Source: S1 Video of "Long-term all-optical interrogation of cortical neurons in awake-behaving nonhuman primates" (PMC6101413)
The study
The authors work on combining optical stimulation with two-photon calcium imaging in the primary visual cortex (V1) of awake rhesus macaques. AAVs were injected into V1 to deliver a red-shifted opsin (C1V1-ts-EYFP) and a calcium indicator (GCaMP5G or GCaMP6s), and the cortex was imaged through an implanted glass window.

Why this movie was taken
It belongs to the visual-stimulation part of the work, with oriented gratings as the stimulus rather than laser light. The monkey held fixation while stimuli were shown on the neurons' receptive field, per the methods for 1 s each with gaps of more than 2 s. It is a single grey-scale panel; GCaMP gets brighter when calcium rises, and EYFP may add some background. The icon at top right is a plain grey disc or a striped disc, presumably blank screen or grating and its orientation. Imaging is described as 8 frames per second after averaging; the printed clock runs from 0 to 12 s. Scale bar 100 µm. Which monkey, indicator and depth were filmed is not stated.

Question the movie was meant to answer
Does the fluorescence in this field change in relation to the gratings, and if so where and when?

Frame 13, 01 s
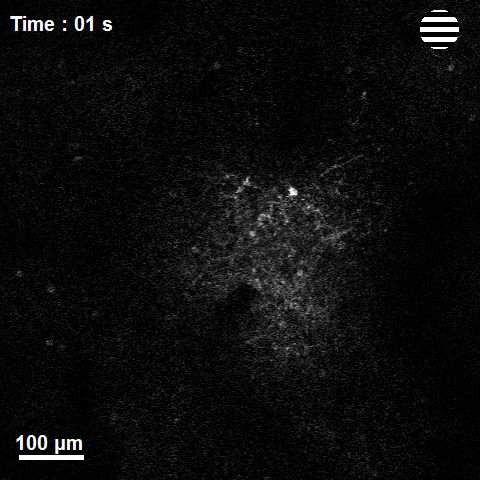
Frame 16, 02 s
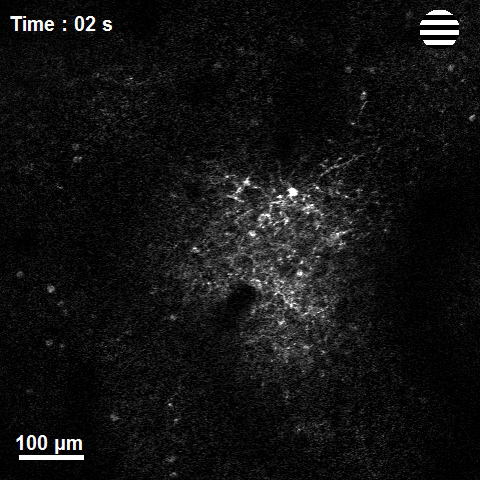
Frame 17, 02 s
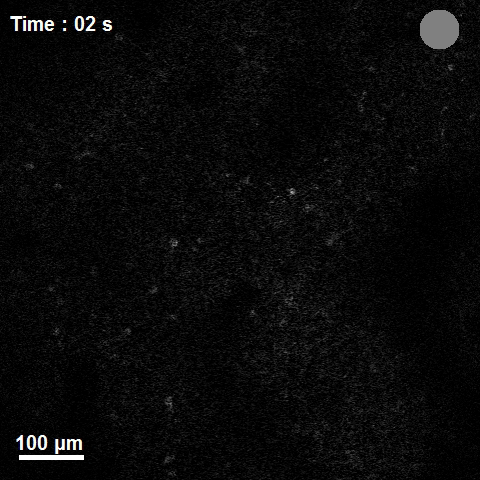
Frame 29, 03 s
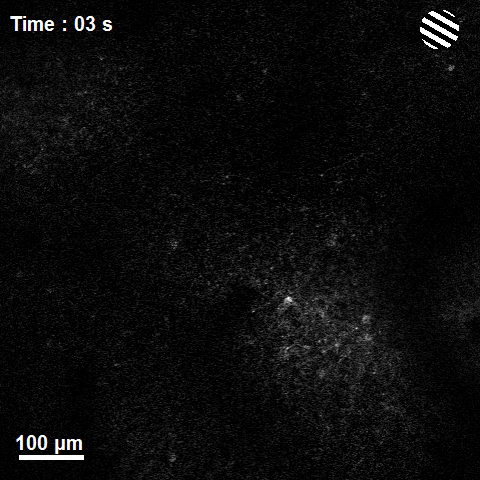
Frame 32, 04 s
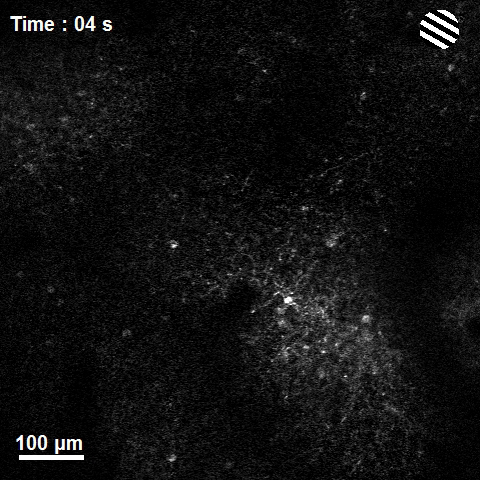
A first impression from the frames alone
Preferred orientation may rotate through a full cycle around the dark flank zone, suggesting a pinwheel hidden there. Seen: neuropil above the dark zone responds to vertical, the edge strip beyond it to steep and tilted, tissue below it to tilted, the centre on its near side to horizontal, then the sixth and fifth territories lead back to the top. Read clockwise, the six gratings fall in order: vertical, steep, tilted, horizontal, sixth, fifth. The notes describe a linear shift and repeats, not rotation around a point. Established: macaque V1 maps contain pinwheels, each covering 180° once. Inference: the dark zone, probably vessel shadow or poor expression, covers the singularity. Only part of the edge strip is in view.

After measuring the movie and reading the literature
A pinwheel in a dark spot, already mapped
Around a dark patch at the right of this monkey visual cortex movie, the preferred stripe angle turns through one full half-circle, so an orientation pinwheel appears to lie in or beside the patch; the authors' own supplementary map already shows it there.

In macaque primary visual cortex neighbouring neurons prefer similar stripe angles, and the preferred angle turns through 180° around points called pinwheel centres (established). The first reader suspected one such point inside a dark zone at the right of this movie.

Two limits come first. The zone is too dark to show its own tuning, so a centre inside it is inferred from its surroundings. And one of ten processing variants, z-scoring, shows no rotation on any of four loops.

The pixels otherwise agree. I built a preferred-angle map from the six grating responses, each minus its own baseline. All four loops around the zone give a half-turn, the signature of one net pinwheel, centred at (408,242). Going clockwise, preference runs from 70° above, through 77° at the upper edge, to 129° in the edge strip, 126° below, 162° lower left, 15° on the left, 28° and 50° up the near side, and back. Strip and lower tissue are one domain, not two steps. Six of seven loops elsewhere give zero; the seventh rings a second, opposite pinwheel at (284,389).

The half-turn survives removal of the dark pixels (8 of 8 settings), separate pixel subsets (4 of 4) and most random offsets. A simple sum lost it when the vertical grating was left out, but a fit suited to unequal angles keeps it in 6 of 6 omissions. Scaling alone and mean subtraction alone also keep it; only their combination fails, probably because it adds offsets larger than the signal in dim tissue (inference). Shuffled labels often give a half-turn too (516 of 720), so the orderly sequence is the real evidence. The edge strip is not glare: a dark trough separates it from the lower patch, and it has its own cell and capillary-like hole.

The movie seems to be spliced, probably averaged segments, since blank starts are nearly alike. That affects timing, not the map.

The source paper already has the answer. S3 Fig B and D map what appears to be this field on Days 158 and 292 and label it 'orientation pinwheel structure'. Both singularities on Day 158 lie within about 10 pixels of mine by eye. Day 158 may be the movie's own data; Day 292 is the independent repeat. The S3 bar legend looks mirror-reversed against the movie's icons, so the sense of rotation is open.

S2 Video cannot test orientation. Whether the dark zone is vessel shadow remains untested. The observation holds, the interpretation is well supported, and the finding is ordinary and already published.

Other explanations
1. Edge-strip signal is out-of-focus light from the lower patch. For: same tuning (129 vs 126°). Against: dark trough between them, local cell and capillary detail. About 3%.
2. Smoothing across the gap invents one point; the truth is a short fracture or several singularities summing to +0.5. For: the gap is too dark to see into. Against single-shift versions: winding holds at 5 px smoothing and in 8 of 8 dark-excluded maps. The net turn stands; the inner layout is undecided. About 15%.
3. Offset or display artefact. For: z-score gives 0 on 4 of 4 loops; 13.5% of SD 3 offsets break it. Against: the other variants, and no drift (at most 0.3 px). About 3%.
4. Single-trial fluctuation. Against: the blank starts correlate 0.91-0.95 with each other and 0.88-0.93 with the mean of six peaks, suggesting spliced, probably averaged segments (averaging inferred), and Day 292 shows the same point. About 1%.

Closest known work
Nearest: PMC6101413 (opened): same pinwheel, plotted in S3B/D; nothing is left as new but the remark that its centre lies in the dark zone. PMC9524828 (passages opened): wallaby pinwheels found with the same winding-number method, +/-1/2 each; other species, intrinsic imaging. PMC7738493 (passages opened): two-photon maps in primate V1, discusses pinwheel centres; passages read do not concern vessel-hidden ones. PMC9048976 (passages opened): pinwheel singularities in visual cortex by fMRI, cites cat two-photon work. PMC4956408 and PMC5122974: search result only.

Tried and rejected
Z-scored maps: 0 on 4 of 4 loops, unresolved except by the inferred offset explanation. Dropping the vertical grating with a simple vector sum: 0, because unequal spacing biases the sum; the least-squares fit gives +0.5. Label shuffling as a null: uninformative. S2 Video as a repeat: no orientation information. Pixel overlay on S3: not possible, figure file not in the sandbox; positions read by eye.

